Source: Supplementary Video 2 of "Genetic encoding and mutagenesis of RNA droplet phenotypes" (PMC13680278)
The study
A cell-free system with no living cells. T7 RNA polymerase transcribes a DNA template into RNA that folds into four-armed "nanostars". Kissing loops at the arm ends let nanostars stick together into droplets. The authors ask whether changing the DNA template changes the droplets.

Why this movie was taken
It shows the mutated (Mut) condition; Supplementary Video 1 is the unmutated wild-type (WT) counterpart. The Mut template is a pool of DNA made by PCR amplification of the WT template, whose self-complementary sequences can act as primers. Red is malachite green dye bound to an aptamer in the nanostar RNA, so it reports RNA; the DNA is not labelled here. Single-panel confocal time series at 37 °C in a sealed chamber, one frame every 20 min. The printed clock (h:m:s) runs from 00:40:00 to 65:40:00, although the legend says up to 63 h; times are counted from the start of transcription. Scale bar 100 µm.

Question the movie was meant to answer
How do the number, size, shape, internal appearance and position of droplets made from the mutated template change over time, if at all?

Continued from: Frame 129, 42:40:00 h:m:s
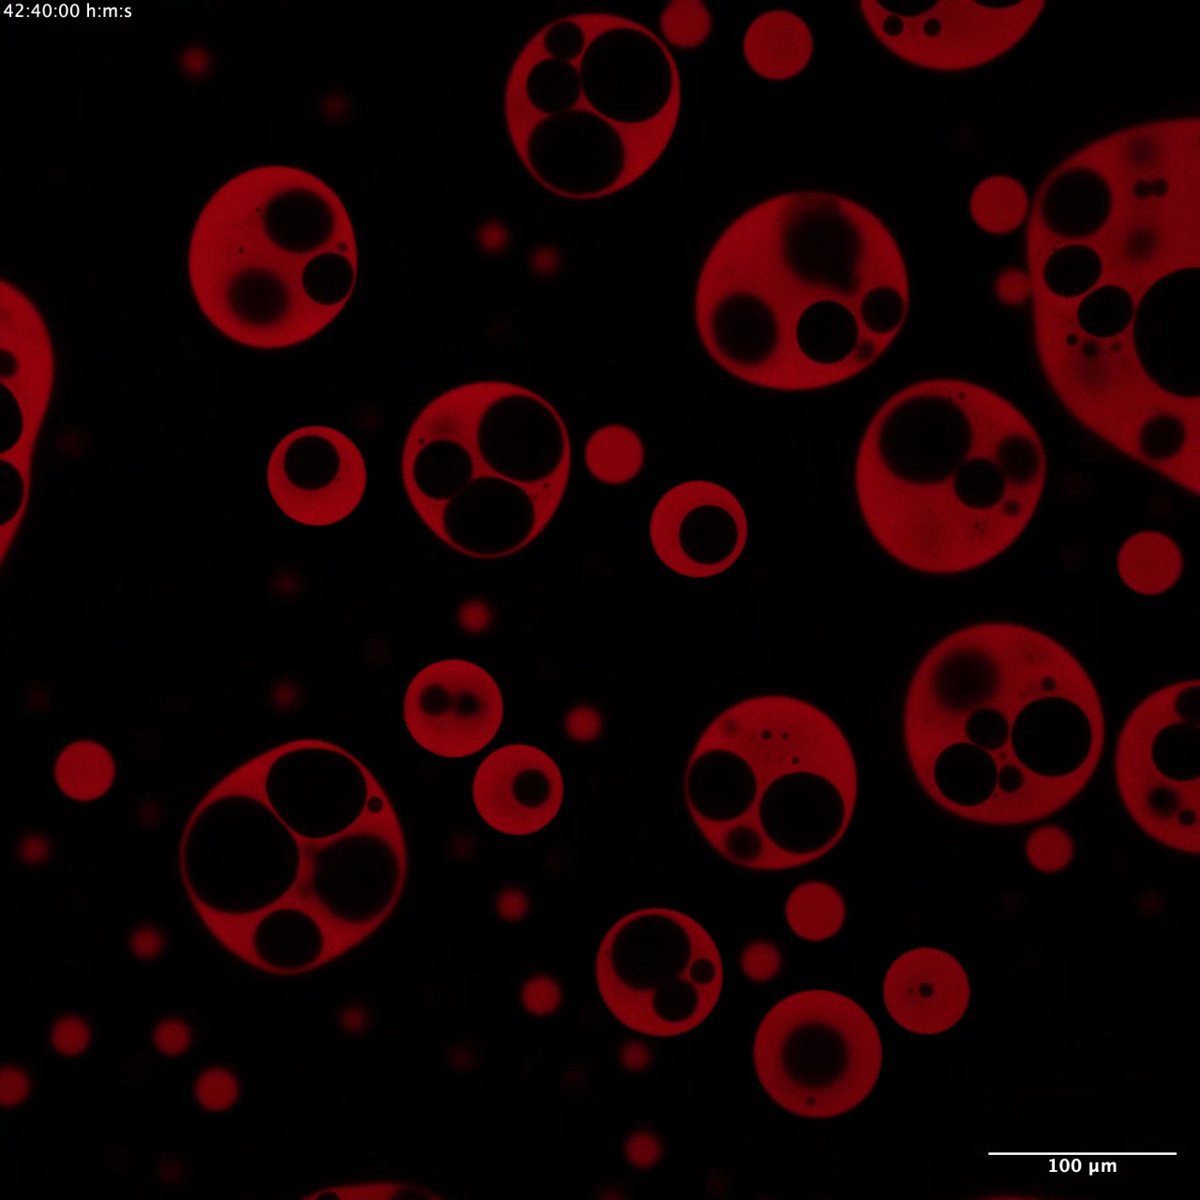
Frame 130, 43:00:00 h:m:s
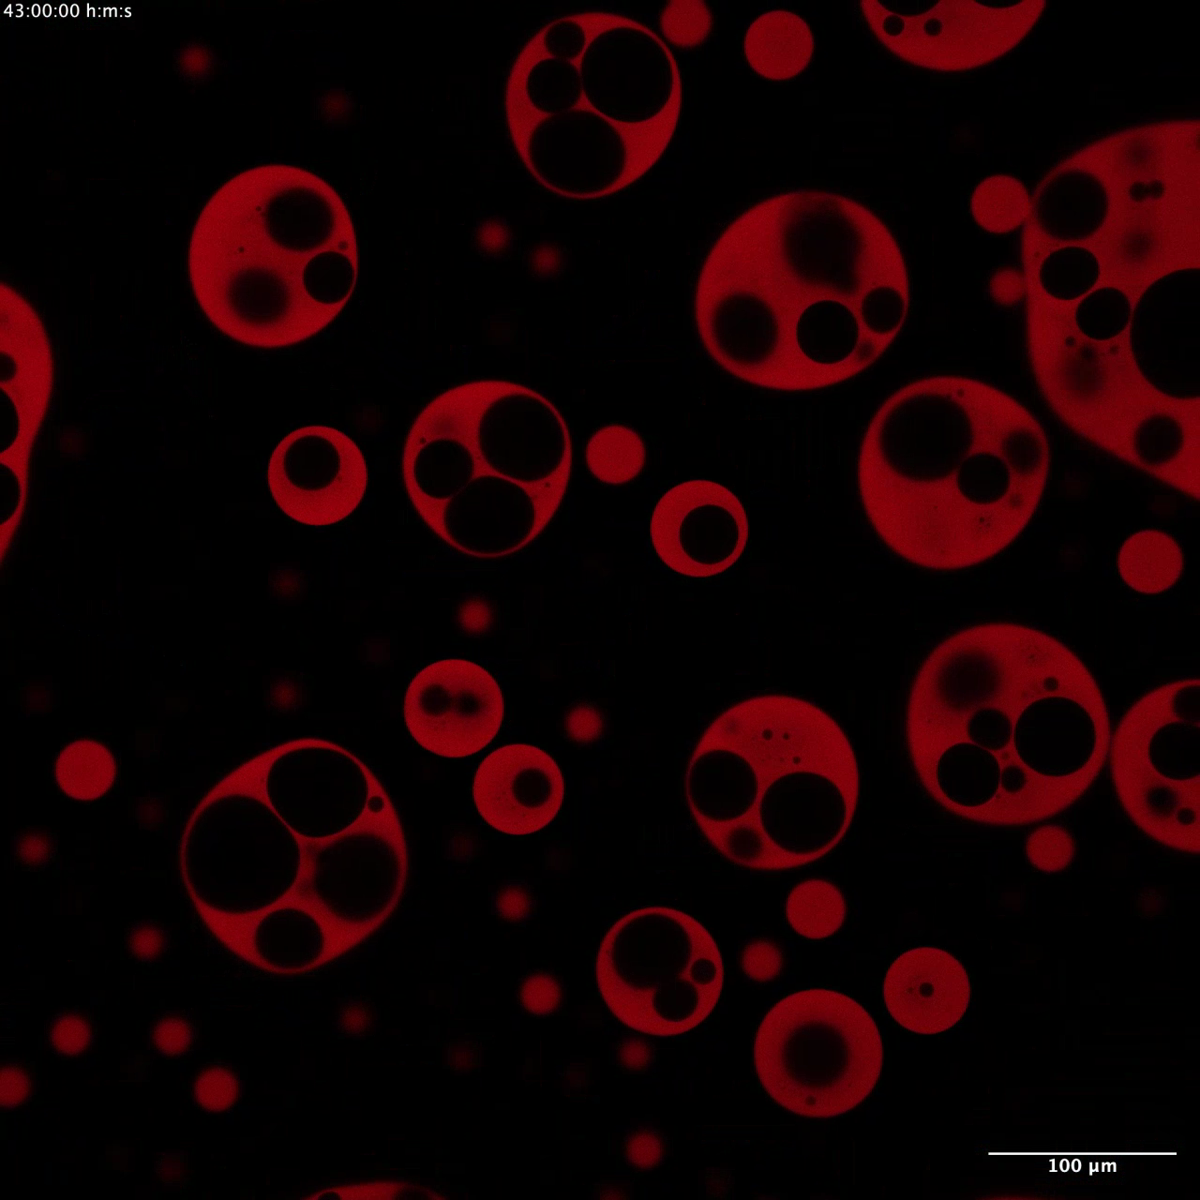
Hollow droplets are closing in on one another and on the large fused body, apparently setting up the next mergers. Two multi-void droplets draw together from both sides, shrinking a gap of about 6–7 µm almost to contact without a visible neck. Another shifts about 3 µm toward the fused body and its near shoulder becomes more angular, although a dark gap remains in this plane. Perhaps the two already touch above or below it, which would let surface tension pull before fusion is visible here.

The fused body is still relaxing. Its side advances 2–3 µm, closing on a solid neighbour, while a faint satellite shifts outward by a similar amount, probably pushed by the body or the solution it displaces. Voids stay separate, and no inflation is detectable in 20 minutes. Most solid droplets away from these contacts hardly move, so the motion is local rather than a drift of the whole chamber.

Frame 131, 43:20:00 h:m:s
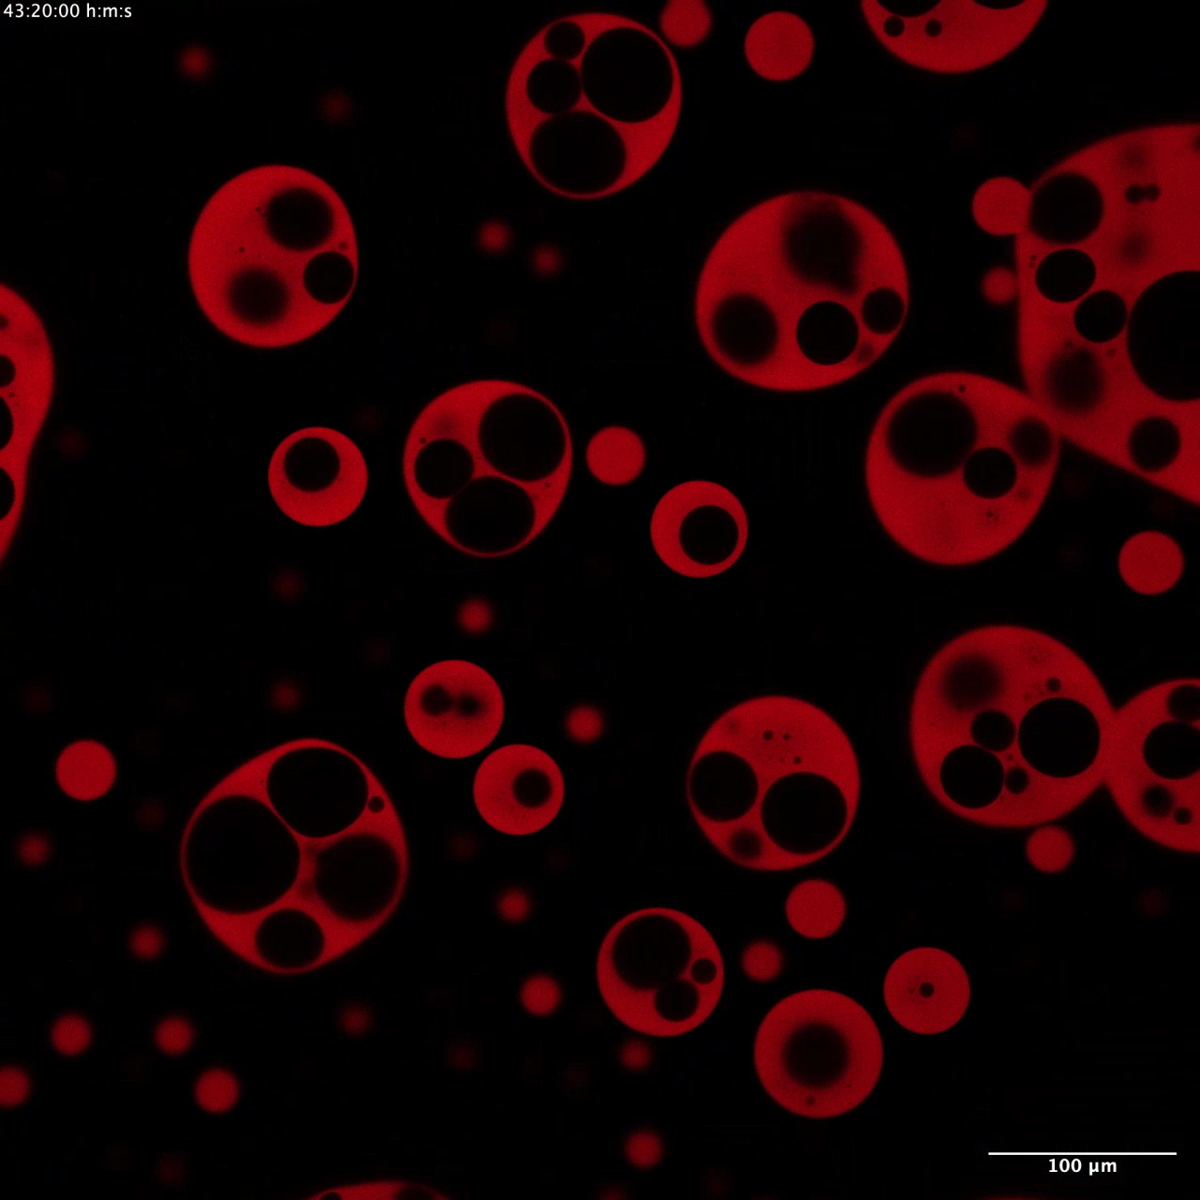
Both contacts that were closing at 43:00 have opened into true fusions. The two multi-void droplets now share an RNA neck roughly 40 µm wide, and the angular-shouldered droplet joins the large fused body through one about 30 µm wide. Such wide openings within 20 minutes, while whole bodies take hours to round up, fit surface tension pulling hardest where the junction is most sharply curved. The second droplet also moves about 4–5 µm into its partner. That fits my earlier guess that the two already touched out of plane, though a fresh contact between frames is possible.

Voids do not join across either neck, so RNA again connects first. In the fused body, a blurred void near the junction looks larger and darker, probably because RNA flow has shifted it toward the focal plane; inflation would be unusually fast.

The fused body still relaxes: its side bulges about 3 µm, pressing against the solid neighbour and displacing the faint satellite outward. Distant droplets barely change in size or place. All of them brighten by about 15% at once, as WT droplets do at the same clock time, so that step is a change in imaging and not new RNA.

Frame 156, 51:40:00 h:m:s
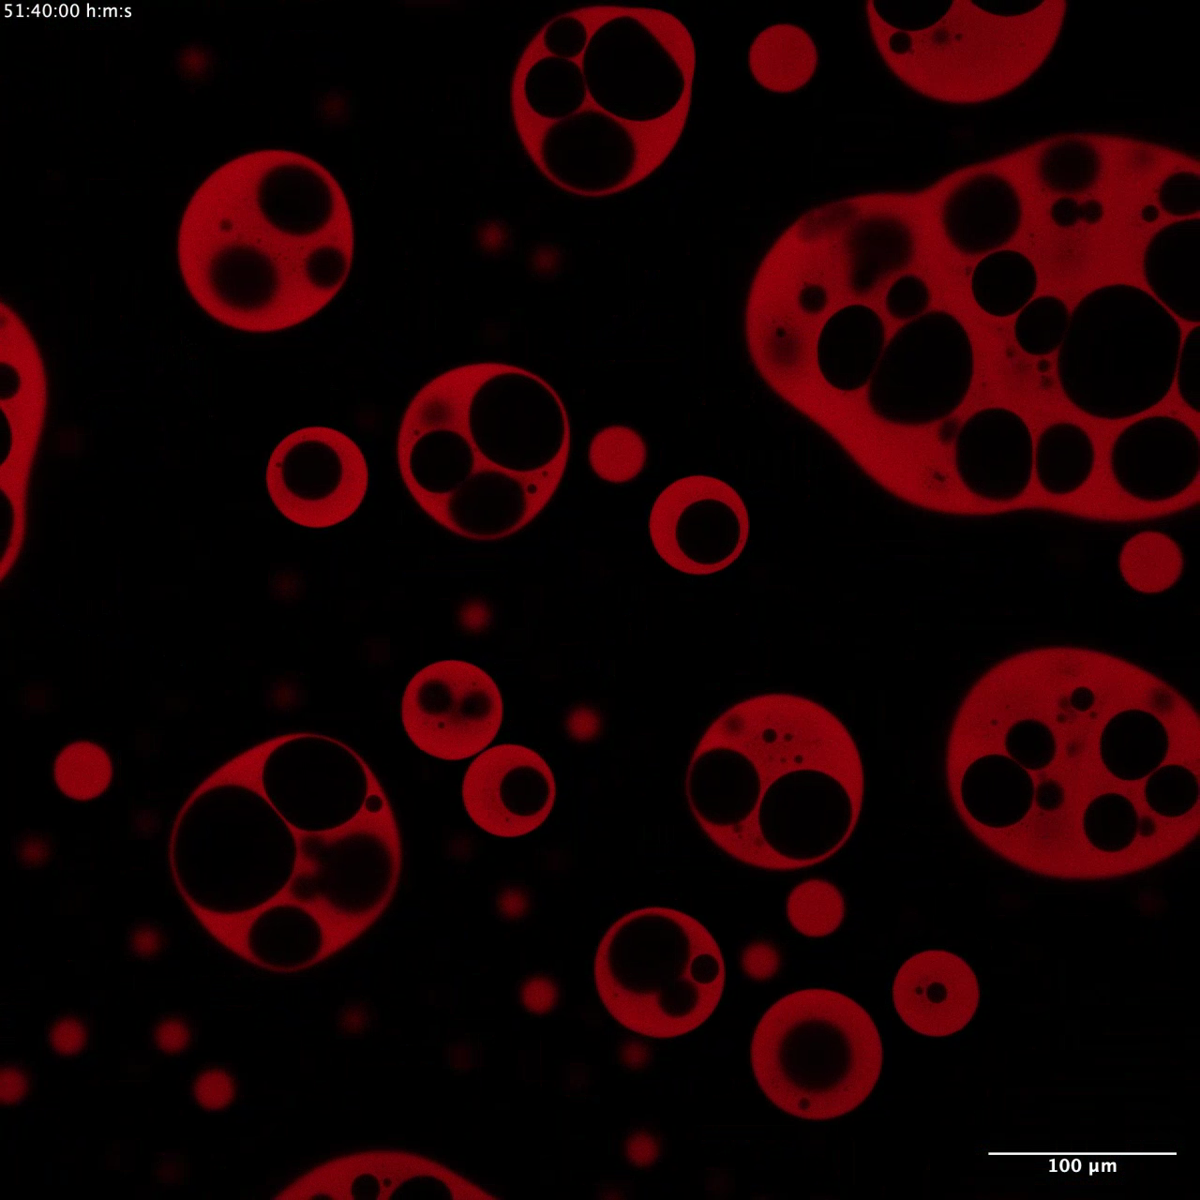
Mergers now trigger further mergers, and RNA gathers into a few very large bodies. The large fused body broadens its junction and absorbs its solid neighbour, whose bump has smoothed by 46:00. As the newly joined lobe relaxes, its upper side swells toward a nearly stationary four-void droplet. They touch by 47:20, share a broad neck by 49:00, and form one elongated body with only shallow waists by 51:40, so the RNA still flows past 50 hours. The other hollow pair becomes a smooth oval after swallowing a satellite.

Voids near junctions are stretched and wedged by the flow. In the smooth oval, one is squeezed to a slit and fades from this plane by about 50:20. Most partners' voids stay separate, but two neighbours from the same lobe apparently become one around 50:20, suggesting their thinning wall drained and ruptured.

At another hollow droplet, a freshly absorbed solid neighbour leaves an angular shoulder that the nearest void bulges toward. Elsewhere inflation is slight: one void widens from about 32 to 35 µm in a host that gains about 1 µm. Unfused solid droplets do not grow, and narrow by 1–2 µm in this plane.

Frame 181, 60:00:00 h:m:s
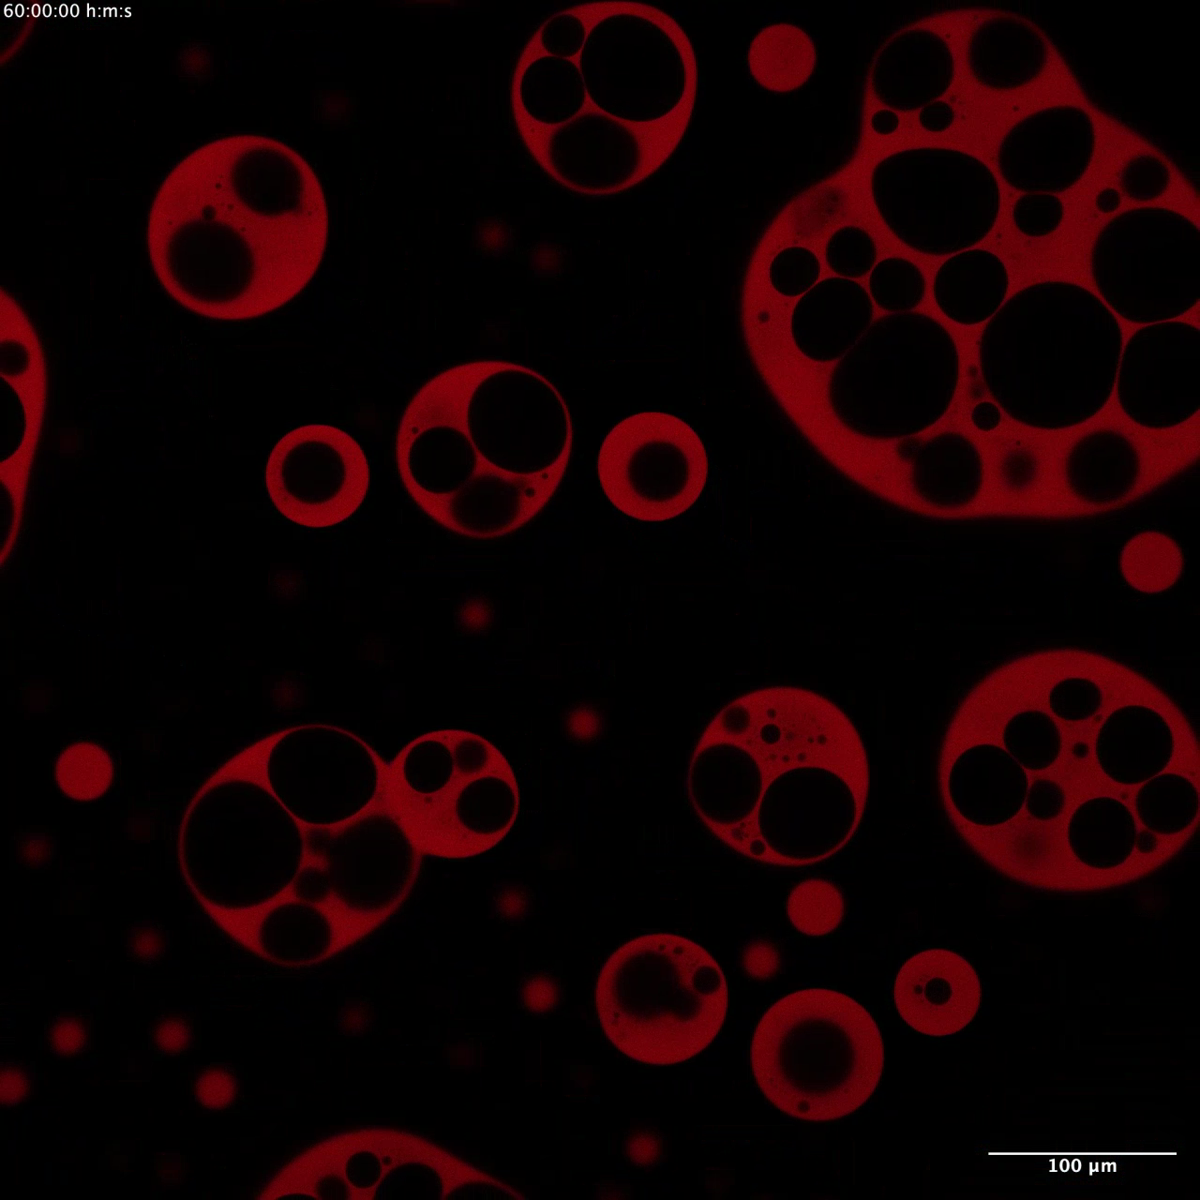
The RNA continues to flow and gather through chained mergers past 56 hours, and walls between voids now rupture within the largest body. That body touches another hollow droplet around 54:20. By 56:00 they share a broad neck, and by 60:00 the newcomer is a blunt lobe with its two main voids still separate. The void beneath the junction widens gradually, from roughly 40 µm to about 65 µm across by 58:00. A blurred void appears just across the neck, enlarges and then fades over the same hours, with an RNA wall between the two in this plane. The first may be stretched by flow into the neck, or fed by the second above or below focus. Deeper inside, the central void opens into a neighbour at 54:40 and is rounded by 56:00, and two small voids become one by about 59:00, so separation between voids is only delayed.

Elsewhere, two hollow droplets fuse by 54:20 and round up within about two hours, then join a multi-void droplet by 60:00. A single-void droplet drifts to a solid one and absorbs it; the combined size roughly matches the two parents, suggesting RNA is pooled rather than newly made. Another drifts about 15 µm and probably swallows a faint satellite.

Unfused solid droplets do not grow, and isolated voids inflate only slightly.

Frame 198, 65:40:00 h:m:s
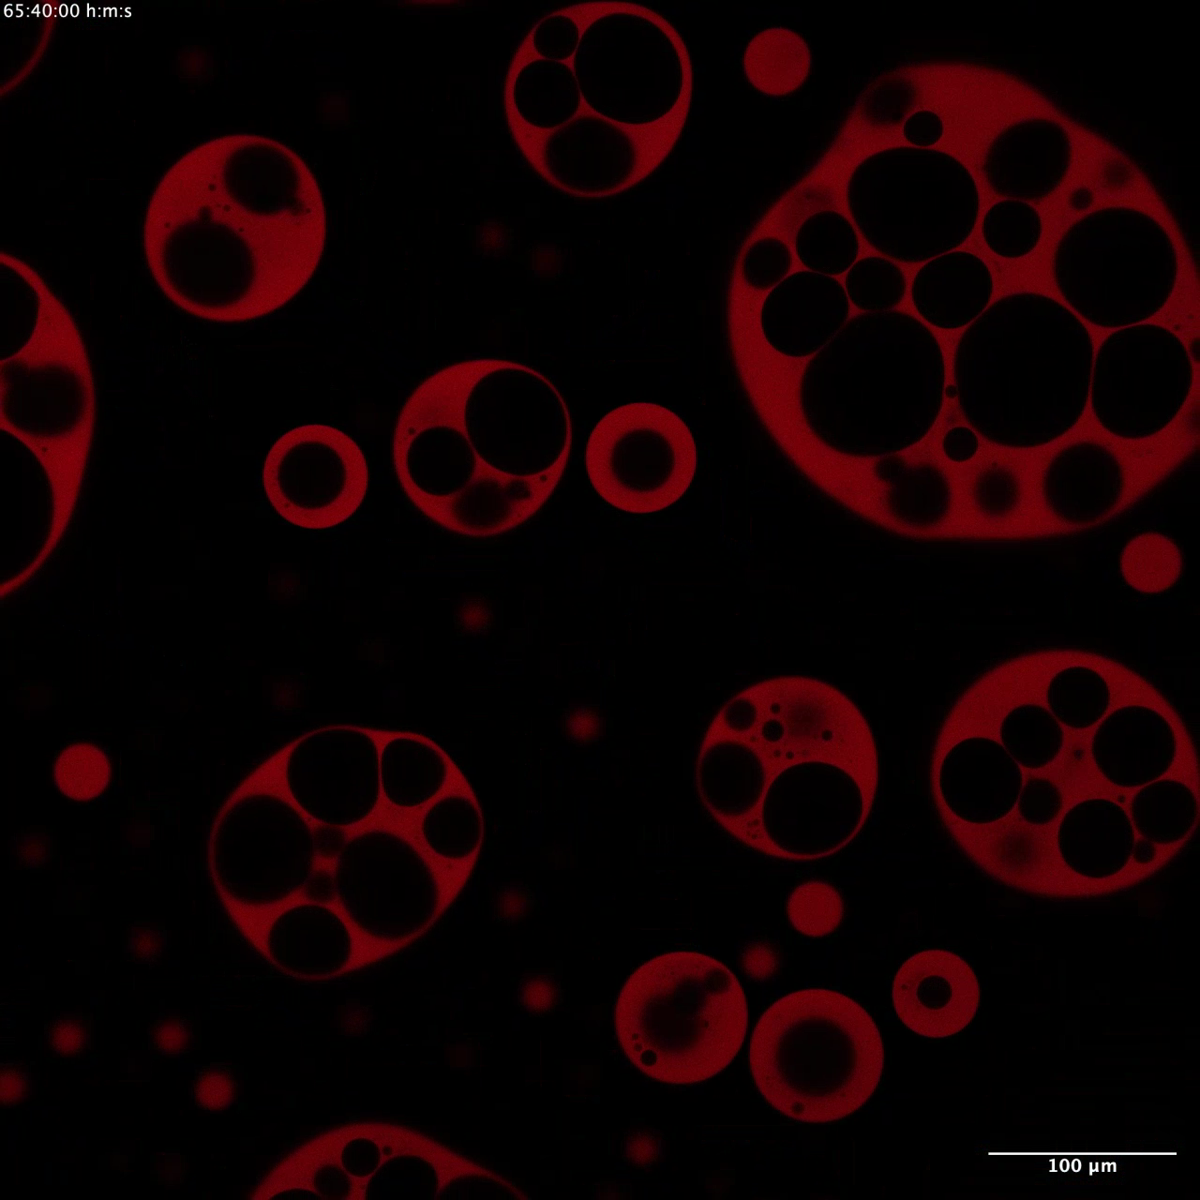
The RNA still flows past 65 hours, as surface tension draws the latest mergers into compact, foam-like bodies. In the largest, the blunt lobe retracts almost 30 µm while the opposite side advances about 10 µm. One of its two main voids blurs and vanishes from view by 62:40, probably carried out of focus, though rupture cannot be excluded.

The smaller fused pair fills in its neck within about an hour, then slowly compacts. Its main voids stay separate and tightly packed, leaving the outline slightly angular, so void walls may now limit rounding.

Some voids still inflate: one widens by about 3 µm, to nearly 20 µm, inside an almost unchanged host, perhaps partly by taking in a tiny neighbour. Two hollow droplets approach others, one narrowing its gap from roughly 18 to 4 µm, without fusing. Solid droplets keep their positions and narrow by less than 1 µm in this plane. Coarsening is therefore unfinished. WT droplets are still round, free of voids and nearly motionless at this time, so hollowing and travel distinguish the Mut condition, at least in this one pair of movies.

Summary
T7 RNA polymerase transcribes a mutated DNA pool into nanostars, whose kissing loops hold them together in RNA-rich droplets. By 00:40 many droplets a few micrometres wide have condensed. They gather into islands by 01:00 and fuse into branched, perforated bodies by 01:40. Surface tension rounds nearly all of these by 08:20, showing that the RNA is a viscous liquid. Malachite green brightens over the first hours, consistent with continued transcription; later jumps at 19:40 and 43:20 also occur in the WT movie and come from imaging.

From about 02:20–02:40 a second process hollows the larger droplets. RNA-poor voids open, enlarge and sometimes inflate their hosts. From about 10 h hollow droplets travel, usually with the void behind, and from about 17 h they increasingly meet and merge, while most solid ones stay in place. The RNA of merging droplets joins first; their voids usually stay separate for hours, and several walls rupture after 50 h. Successive mergers build a foam-like body at least 250 µm wide by 65:40. Coarsening is then unfinished, and the RNA still flows.

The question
The movie shows the time course of Mut droplets clearly. Number falls from about 900 (00:40) to about 140 (10:40) and 34 (65:40), counting faint ones. Width rises from a few micrometres to over 200 µm. Shape goes from small droplets through branched bodies (01:40) to rounded ones (10:40), with temporary distortion at each merger (26:00, 43:20). Interiors change from apparently uniform to multi-void. Hollow droplets move; most solid ones do not. In the WT movie, droplets round up within hours and stay free of voids and nearly still: those at least 10 µm wide go from about 140 (10:40) to 126 (65:40), against 108 to 30 here, and none exceeds roughly 65 µm at the end. Hollowing, travel and late coarsening therefore go with the mutated template, although one movie of each cannot replace replicates. One optical plane leaves volume uncertain, and DNA location is not shown.

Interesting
First, voids may grow by taking in water. In one nearly stationary droplet, from 10:40 to 43:00, the void widens from about 6 to 32 µm and its host from 47 to 52 µm; assuming spheres, RNA volume changes by less than 1%. Trapped solutes could drive this, as cut fragments do in DNA nanostar droplets (PMC10275875). Internal demixing of normal and mutant RNA could still start the voids. Confidence is moderate; test with z-stacks, labelled DNA or nucleotides, and osmotic shifts.

Second, hollow droplets move away from their voids. In about nine of ten four-hour intervals in which one shifted more than 5 µm, it headed away from its off-centre void. Solid neighbours shift only about 1 µm, so bulk flow is not the cause. Popping voids propel DNA droplets elsewhere (PMC10275875), but no pop accompanies most of this slow drift, so an uneven surface or uneven swelling is possible. The pattern is fairly certain, the cause is not; test by tracking droplets with labelled DNA and tracer beads.

Third, hollowing depends on size: at 65:40 the in-focus droplets without voids are about 36 µm wide or less. Size is not enough, because WT droplets up to about 60 µm stay solid. Unfused solid droplets narrow with time, from about 34 to 29 µm and from 24 to 15 µm between 10:40 and 65:40, but WT droplets of similar size narrow about as much and WT droplets over 50 µm do not. A rising focal plane explains this best; slow RNA loss from small droplets is possible. Test with z-stacks and RNA gels.

